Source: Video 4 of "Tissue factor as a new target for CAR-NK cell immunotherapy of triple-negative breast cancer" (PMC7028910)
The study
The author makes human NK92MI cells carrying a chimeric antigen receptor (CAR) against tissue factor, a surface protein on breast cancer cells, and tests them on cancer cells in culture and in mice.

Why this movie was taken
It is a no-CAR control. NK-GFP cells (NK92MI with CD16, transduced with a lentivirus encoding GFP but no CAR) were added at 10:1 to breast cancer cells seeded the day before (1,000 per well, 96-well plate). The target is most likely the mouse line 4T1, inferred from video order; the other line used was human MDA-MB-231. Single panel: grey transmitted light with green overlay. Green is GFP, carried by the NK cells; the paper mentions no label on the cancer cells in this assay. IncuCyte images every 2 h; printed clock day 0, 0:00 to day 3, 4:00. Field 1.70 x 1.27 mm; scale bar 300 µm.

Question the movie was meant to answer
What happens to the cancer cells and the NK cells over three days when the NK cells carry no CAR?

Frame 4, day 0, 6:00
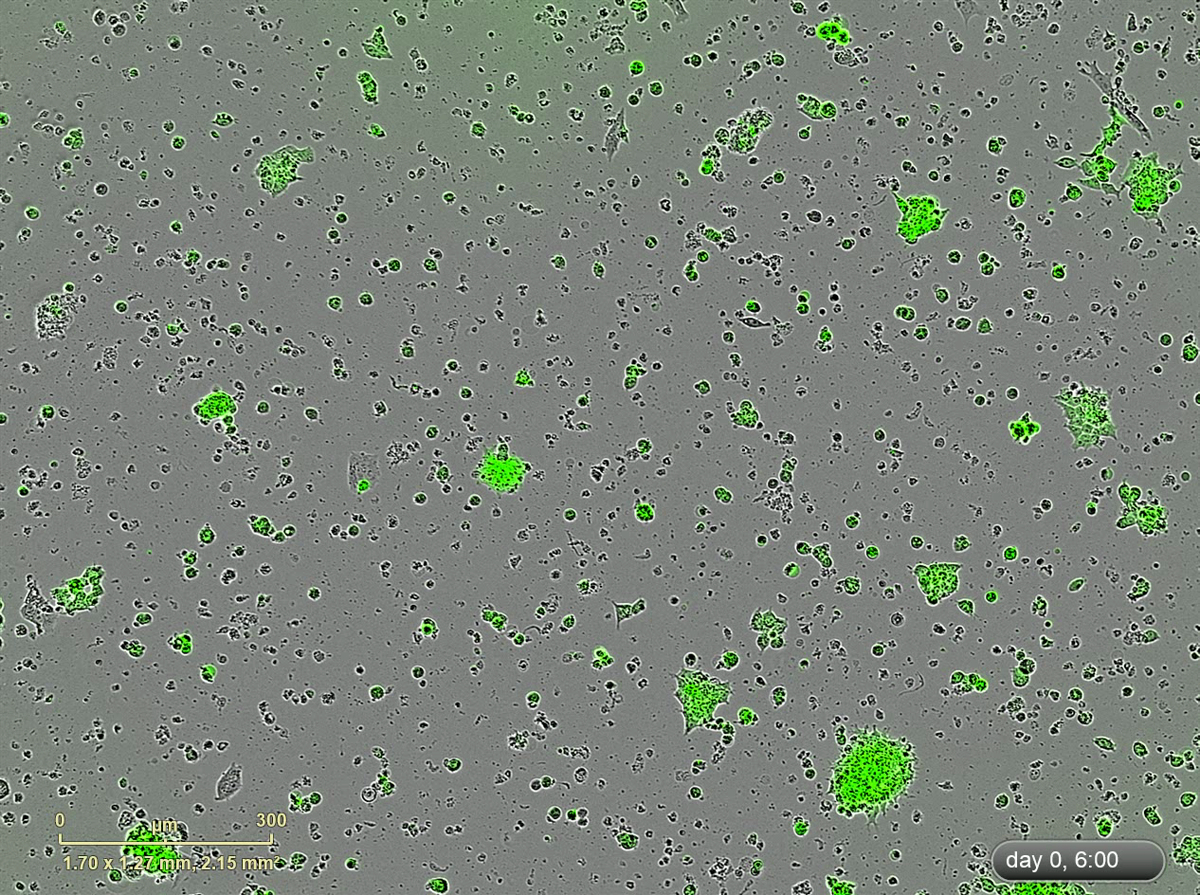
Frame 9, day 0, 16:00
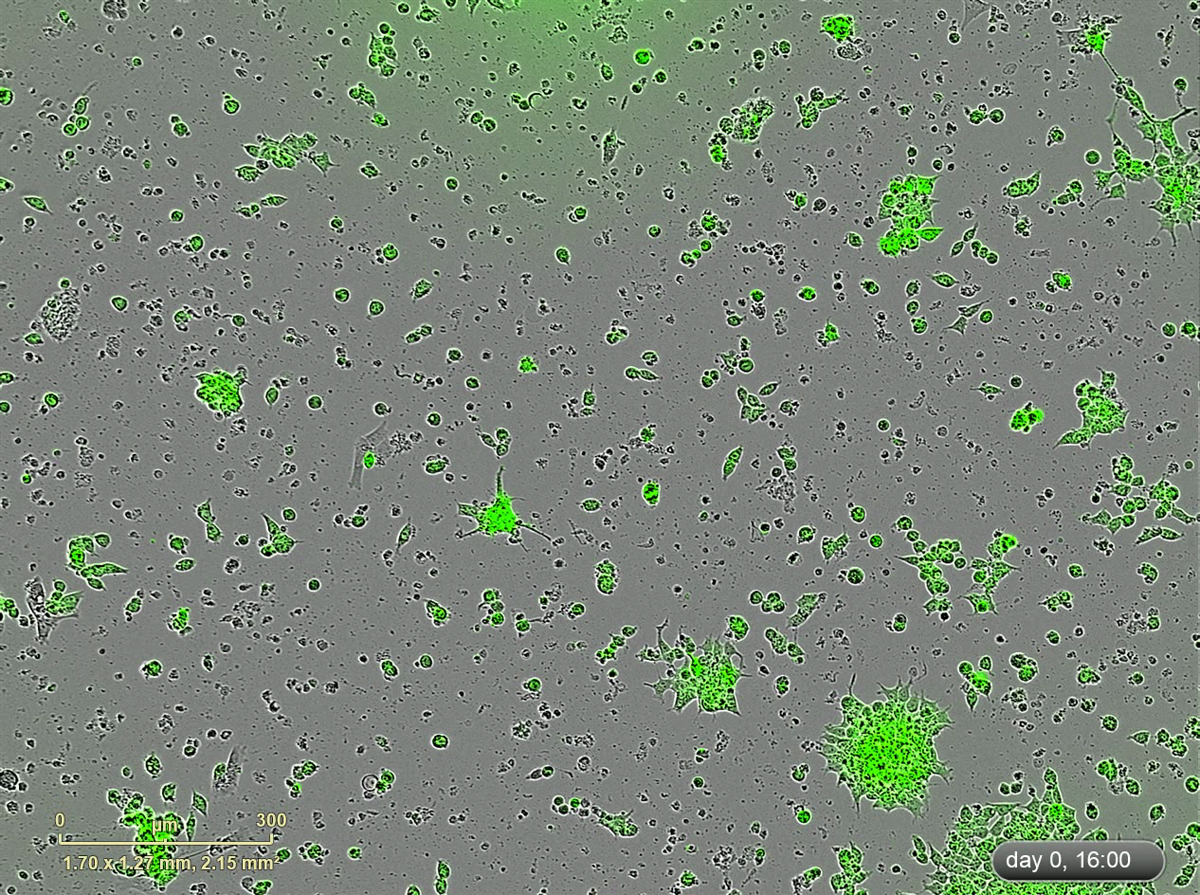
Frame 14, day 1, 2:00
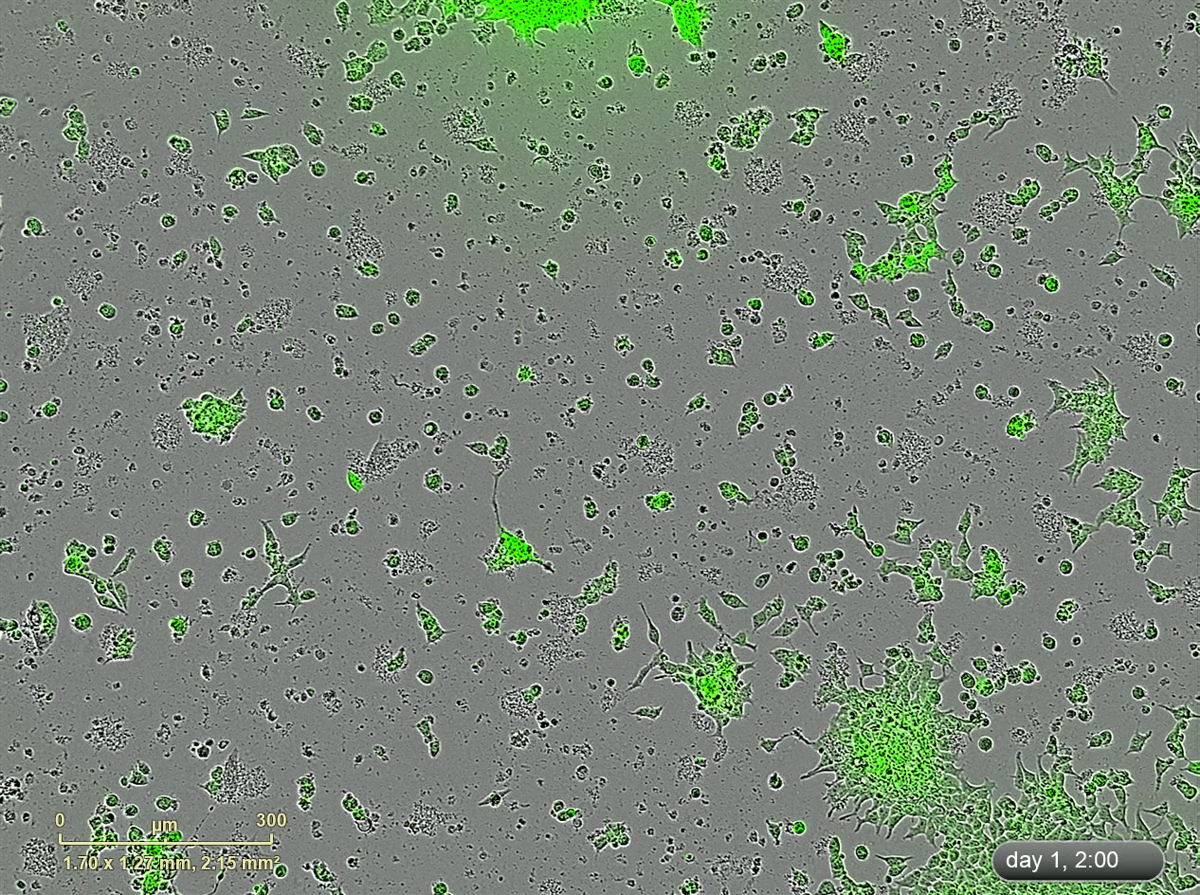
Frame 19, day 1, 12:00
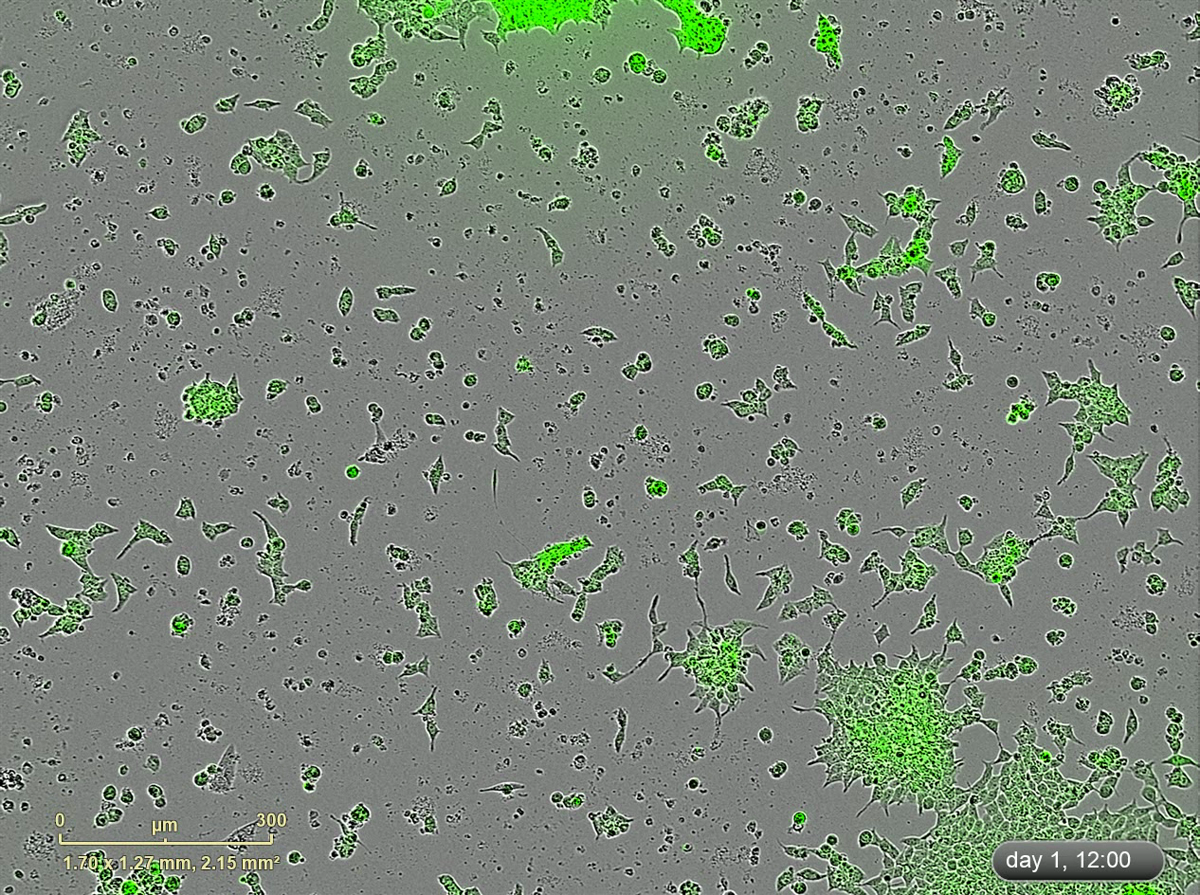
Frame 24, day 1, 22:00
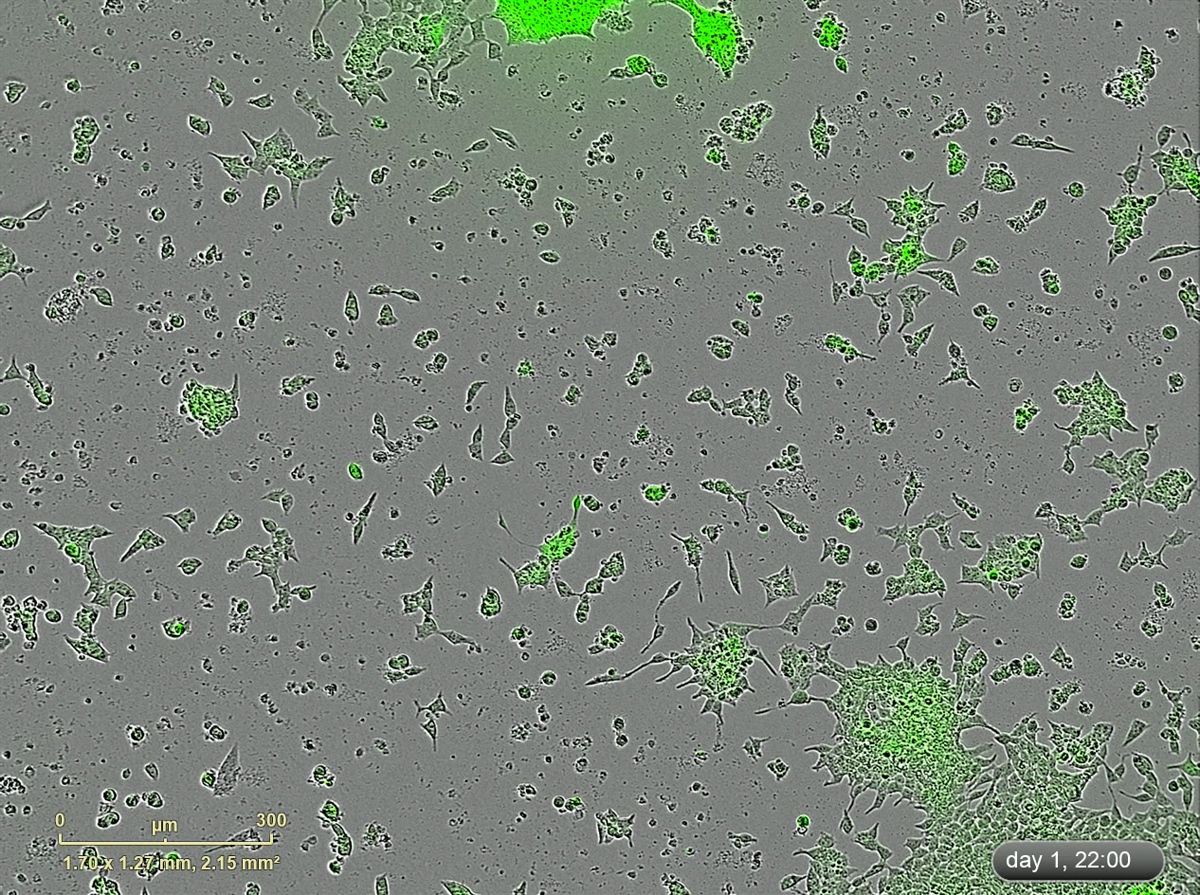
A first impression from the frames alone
Supposed suspension NK clusters become flat, cobblestone-like GFP-positive sheets. Seen: round GFP-positive clusters fuse, flatten, grow spiky rims and join a tightly packed polygonal layer. Many single GFP-positive cells also become teardrop- or spindle-shaped. Known: NK92-type cells usually grow as suspension aggregates. Inference: the GFP-positive preparation may contain an adherent cell type, such as carried-over packaging cells or vector-transduced tumour cells, or these NK cells may have switched to an adherent state. The control cannot be read as NK versus tumour until this is settled.

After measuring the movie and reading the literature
Control "NK cells" stick, spread and form sheets
In 2 of 2 control films, and 0 of 2 CAR films, many green cells supplied as natural killer cells stick to the dish and spread into sheets; a contaminating adherent line is the likely but untested cause, so these films are weak evidence that control NK cells leave cancer cells to grow.

What cannot be tested here comes first: there is no film of the NK-GFP cells alone, no lineage stain and no genotype. What the green cells do is seen; what they are is inferred.

NK92-type cells usually live as loose floating clumps (established knowledge). Video 4 was meant to show such cells, carrying GFP but no CAR, beside growing breast cancer cells. In one crop, 3 of 3 round green balls settle and flatten with spiky rims by 10-16 h, though another clump stays mostly round to frame 20. A cobblestone layer fills one side of the field. Its green is real: 43-51 grey levels above neutral against 3.5-5.5 in empty areas.

The useful comparison is across four films. Green sheets form in 2 of 2 NK-GFP films and 0 of 2 CAR-NK films, on the same two targets. Large green patches rise from 0 to 90,000 um2 in Video 4 by frame 15, then stop rising until the field jumps; in Video 2 they go from 6,600 to 132,000 um2 by frame 23; single patches in the CAR films stay below 8,400 um2 in the frames I could read. So the behaviour follows the effector preparation, but each preparation is one culture.

Bright rounded green cells are larger in the controls at the first frame: 18.4 um (n=144) against 15.6 um (n=90). Dimmer green cells hardly differ, and an earlier, poorer measure showed no consistent difference.

The best reading is an adherent contaminant in NK-GFP (about 0.80), perhaps packaging cells (about 0.55). 293TN supernatant went onto the NK cells and no filtration is stated; GFP and puromycin resistance share a cassette; HEK cells tend to aggregate in suspension; the paper's own GFP+ 293AD cells form polygonal layers. Supplementary Fig. S4c shows NK-GFP as smooth, evenly bright spheres unlike the other panels, but Fig. 1D looks NK-like. GFP-labelled tumour cells or a true NK state change remain possible.

The consequence is limited. The paper says cancer cells "continued to proliferate" in Videos 2 and 4. Green objects are about 17% of textured area at the start and reach 30% in Video 4 (frame 19) and 43% in Video 2 (frame 23), debris included, so part of the spreading layer came with the effectors. The growth of unlabelled cancer cells was not measured. The films are therefore weak evidence about control NK killing. The killing plotted in Fig. 3 uses parental NK92MI as control. CD45/CD56 staining or STR typing of frozen NK-GFP stock would decide.

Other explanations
1. NK92MI cells turned adherent (about 0.10). For: sold in the paper as a selected NK-GFP line; Fig. 1D; adherent primary NK cells exist (PMC13021156, abstract only). Against: larger bright cells, cobblestone sheets, 0 of 2 CAR-NK films with the same parent and medium. Clonal or vector effects could still separate sister lines.
2. GFP tumour cells, e.g. the lab's MDA-MB-231/Luc+GFP (Methods), in the NK-GFP flask (about 0.08, inside the 0.80). Against: compact balls and epithelial sheets, not spindle cells; shape is weak evidence.
3. Seeded target cells transduced in the well by leftover virus (about 0.04). Against: GFP+ balls already at frame 1; same cell type with two different targets.
4. Unlabelled 4T1 looking green through haze or bleed-through (about 0.02). Against: 43-51 against 3.5-5.5 and a sharp edge; green balls seen to spread. Some 4T1 may be mixed into the layer.
5. 293AD rather than 293TN: cannot be separated here.
Remaining about 0.04: none of these.

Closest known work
Opened: PMC7028910 (source): same films, opposite reading. PMC13316624 (matching passages only): HEK cells have an inherent tendency to aggregate in suspension; same = 293 cells living as balls; differs = no NK culture, no contamination. Not opened, abstracts only: PMC5575032, cross-contaminated human tumour lines, same kind of problem; PMC13021156, adherent primary NK cells. What is left as new: that this NK-GFP control contains adherent, sheet-forming GFP+ cells. I found no paper on packaging-cell carry-over in NK92 and no comment on these videos (searches 28-30, 33-37), but ten title/abstract searches are a weak negative.

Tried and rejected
First size measure found only 0-13 GFP+ round cells per frame and showed no consistent difference (p 0.05 to 1.0); replaced by the ring-profile measure, so the size result depends on the method. A check printed nothing. GFP of spindle against flat cells in Video 2 failed: masks merged neighbours and read 23.5 and 16.9 for "spindles" against 20.7 for flat cells, with local background 3.6, 9.3 and 4.0; that does not support "grey spindles", which rests on eye. Solidity of large aggregates did not separate preparations (0.73-0.76), so "smooth outline" is visual. Texture coverage is unusable late in Videos 3 and 4. No doubling time measured.

